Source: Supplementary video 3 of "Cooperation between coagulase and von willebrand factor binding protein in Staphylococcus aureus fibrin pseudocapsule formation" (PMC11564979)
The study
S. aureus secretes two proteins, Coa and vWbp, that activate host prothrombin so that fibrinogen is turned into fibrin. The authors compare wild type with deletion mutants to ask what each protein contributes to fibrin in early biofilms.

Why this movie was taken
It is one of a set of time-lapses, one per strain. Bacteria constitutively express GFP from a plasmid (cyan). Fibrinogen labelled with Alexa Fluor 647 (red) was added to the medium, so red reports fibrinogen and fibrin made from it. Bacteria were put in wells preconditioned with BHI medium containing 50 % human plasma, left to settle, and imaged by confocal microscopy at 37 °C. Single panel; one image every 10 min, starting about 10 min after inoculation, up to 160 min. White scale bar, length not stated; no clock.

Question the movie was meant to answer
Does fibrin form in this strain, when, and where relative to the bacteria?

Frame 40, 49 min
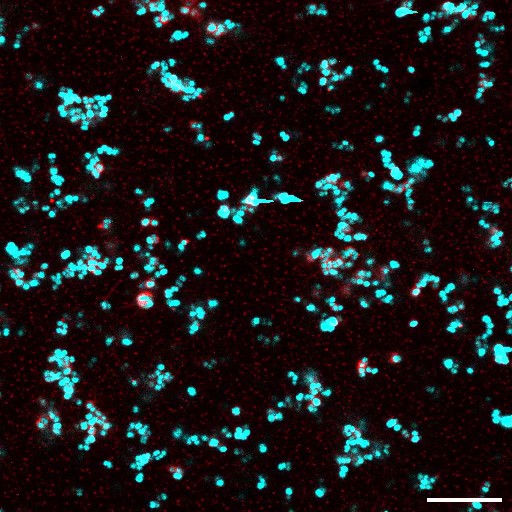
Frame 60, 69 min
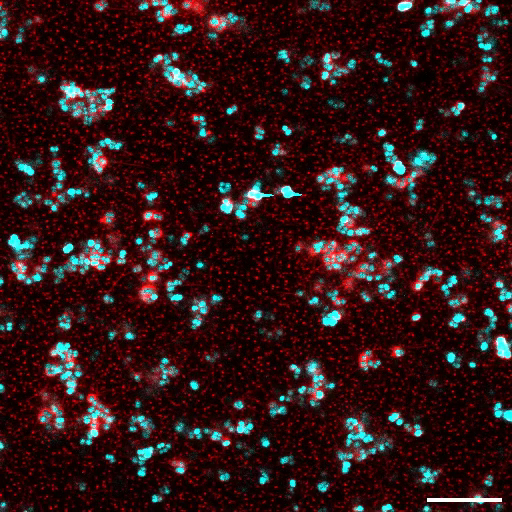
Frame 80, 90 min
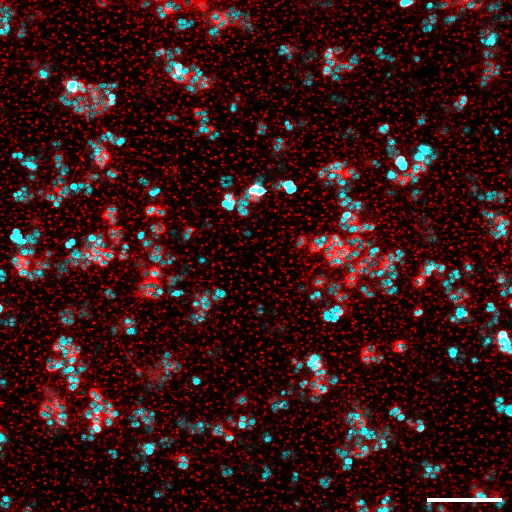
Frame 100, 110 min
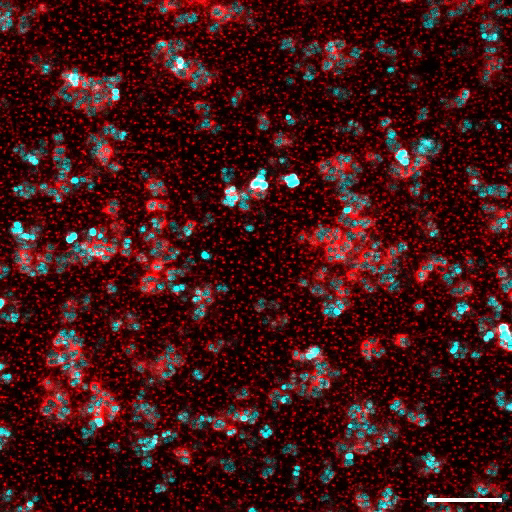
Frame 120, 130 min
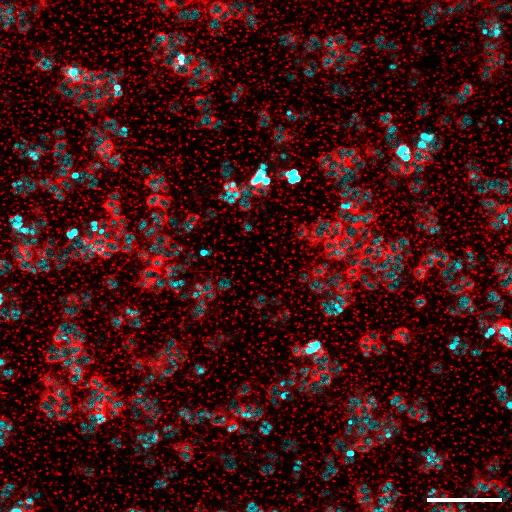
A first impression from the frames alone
Group size and settlement time do not predict which groups coat: some 2-4 cell groups coat among the first, while a large early cluster stays weakly coated. Seen: two small isolated groups already carry strong fibrinogen label at about 39 min and keep it to 160 min. The large compact cluster, present by about 22 min, fills in mainly by 82-96 min. The large bottom cluster is already one of the biggest groups at 10 min, yet stays only weakly labelled at 160 min, unlike the equally early broadest colony. My earlier explanation was that crowding concentrates coagulase; that alone predicts coating should follow size and age. Inference: coating may be a heritable, group-level state, such as heterogeneous coa or clumping factor expression through regulators like SaeRS or Agr, or it may depend on whether the founders met plasma or fibrin before landing. Cells stacked above the focal plane are a simpler alternative.

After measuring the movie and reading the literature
Bigger bacterial groups usually coat more, with exceptions
In one film of staphylococci wrapping themselves in fibrin, 13 of 14 large groups ended up more coated than the typical group, against 6 of 24 tiny ones, yet a few tiny groups were among the first and strongest to coat.

The cause proposed by the first reader cannot be tested here: no coagulase, promoter or lineage was imaged, and only one slice per stack is available. What can be tested is how coating relates to group size and settlement time, in one wild-type field of 70 groups. Fig. 2a shows this field labelled wild type. The movie contains sixteen distinct images, ten minutes apart.

The reader's examples are partly right. Two small groups carry label by 30-40 min and stay near the top of the field. Five of the nine earliest-coated groups are small. The upper-left cluster fills later, as described. The bottom cluster is no failure: it is at the 71st percentile at 60 min and the median at 160 min, with visible rings, and the paper uses its region to illustrate shared pseudocapsules. It is weak only for its size.

The title splits. Settlement time shows no significant relation to coating. Size does, as a class difference: 13 of 14 large groups exceed the field median at 60 and at 160 min, against 6 of 24 tiny ones. This survives changes of mask, threshold and an edge-only measurement. It does not extend further: within each size class there is no trend, and whether the very first groups are size-biased depends on the threshold. The early effect repeats in the strain lacking vWbp, fading by 160 min, and is absent in the strain lacking Coa, whose arrival correlation makes it an imperfect control.

The most plausible account is variation between cells plus a modest size effect. It has support: coa is known to be expressed stochastically (PMC6960292), and small groups scatter most. It also has evidence against it: the scatter is not what independent averaging predicts, neighbouring groups resemble each other, and group GFP does not predict weak coating. A heritable group state has weak early hints but reverses at 160 min and in the vWbp mutant. Contact with fibrin before landing stays open for the two small groups; a wider test was spoilt by compression noise. Stacking is not excluded.

The paper already says that fibrin varies across the biofilm and that single cells coat before dividing. What is added is a per-group count from one field, so interest is low.

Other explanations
1. Heritable group-level state (about 10 % as main cause). For: rank persistence; excess between-group SD; patches 12-18 px apart are more alike within groups at 60 min (0.24 vs 0.28) and 90 min (0.25 vs 0.30). Against: reversed at 160 min (0.30 vs 0.27), near equal at 18-35 px, and mmc5 reversed at 60 and 90 min. Only 65 close between-group pairs; stationary fibrin alone gives persistence.
2. Founders met fibrin before landing (about 30 % for the two small groups). For: the smaller first appears at 30 min beside a red blob. Against: the other shows little red at 20 min. A test on all newly landed groups found no difference from residents (n 41, 37, 13; p 0.97, 0.73, 0.08) but is uninformative, since its red measure also flagged 31 of 41 groups at 20 min, when almost no real label is visible: colour-compression noise.
3. Stacking or focus (not excluded; may add to size effect and to the bottom cluster's weakness). One slice of 30. A crude haze proxy is null (|rho|<=0.17); edge-only shell keeps the size trend.
4. Size or crowding alone: insufficient; no trend within size classes, density weak (rho 0.23-0.26).
5. Selection: the two groups are picked from the tail of many small groups; at 60 min 6 of 44 below 150 px exceed the median large group.

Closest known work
PMC11564979 (opened): same movie, reports variable fibrin and coating before division; differs only in having no per-group numbers. PMC6960292 (opened, passages; nearest for the proposed cause): coa expressed stochastically in a subpopulation in nascent biofilms, Sae-dependent; uses promoter reporters over hours in other strains, and no fibrin coats in the passages read. PMC3257306 (opened, passages): Coa-dependent pseudocapsule, absent in a sae mutant, at 16 h in collagen gel; no early per-group timing in the passages read. PMC12691657 (not opened, abstract opening only): heterogeneous Sae activity in kidney abscesses. Left as new: only the per-group count and correlation of size, arrival and coating in one field.

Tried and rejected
Heritable group state by matched-distance comparison: inconsistent across times and movies. Arrival, haze and field position as predictors: null; density weak. Group GFP at 160 min: null here, positive in mmc5. Mask choice, onset threshold or central stacking as sole cause of the size effect: it persists with narrower masks, four thresholds and an edge-only shell. Pure averaging of independent patches: rejected by the spread. Test for label at landing: uninformative, compression noise; the 40 to 50 min step had an empty class and stopped the script after the other results.

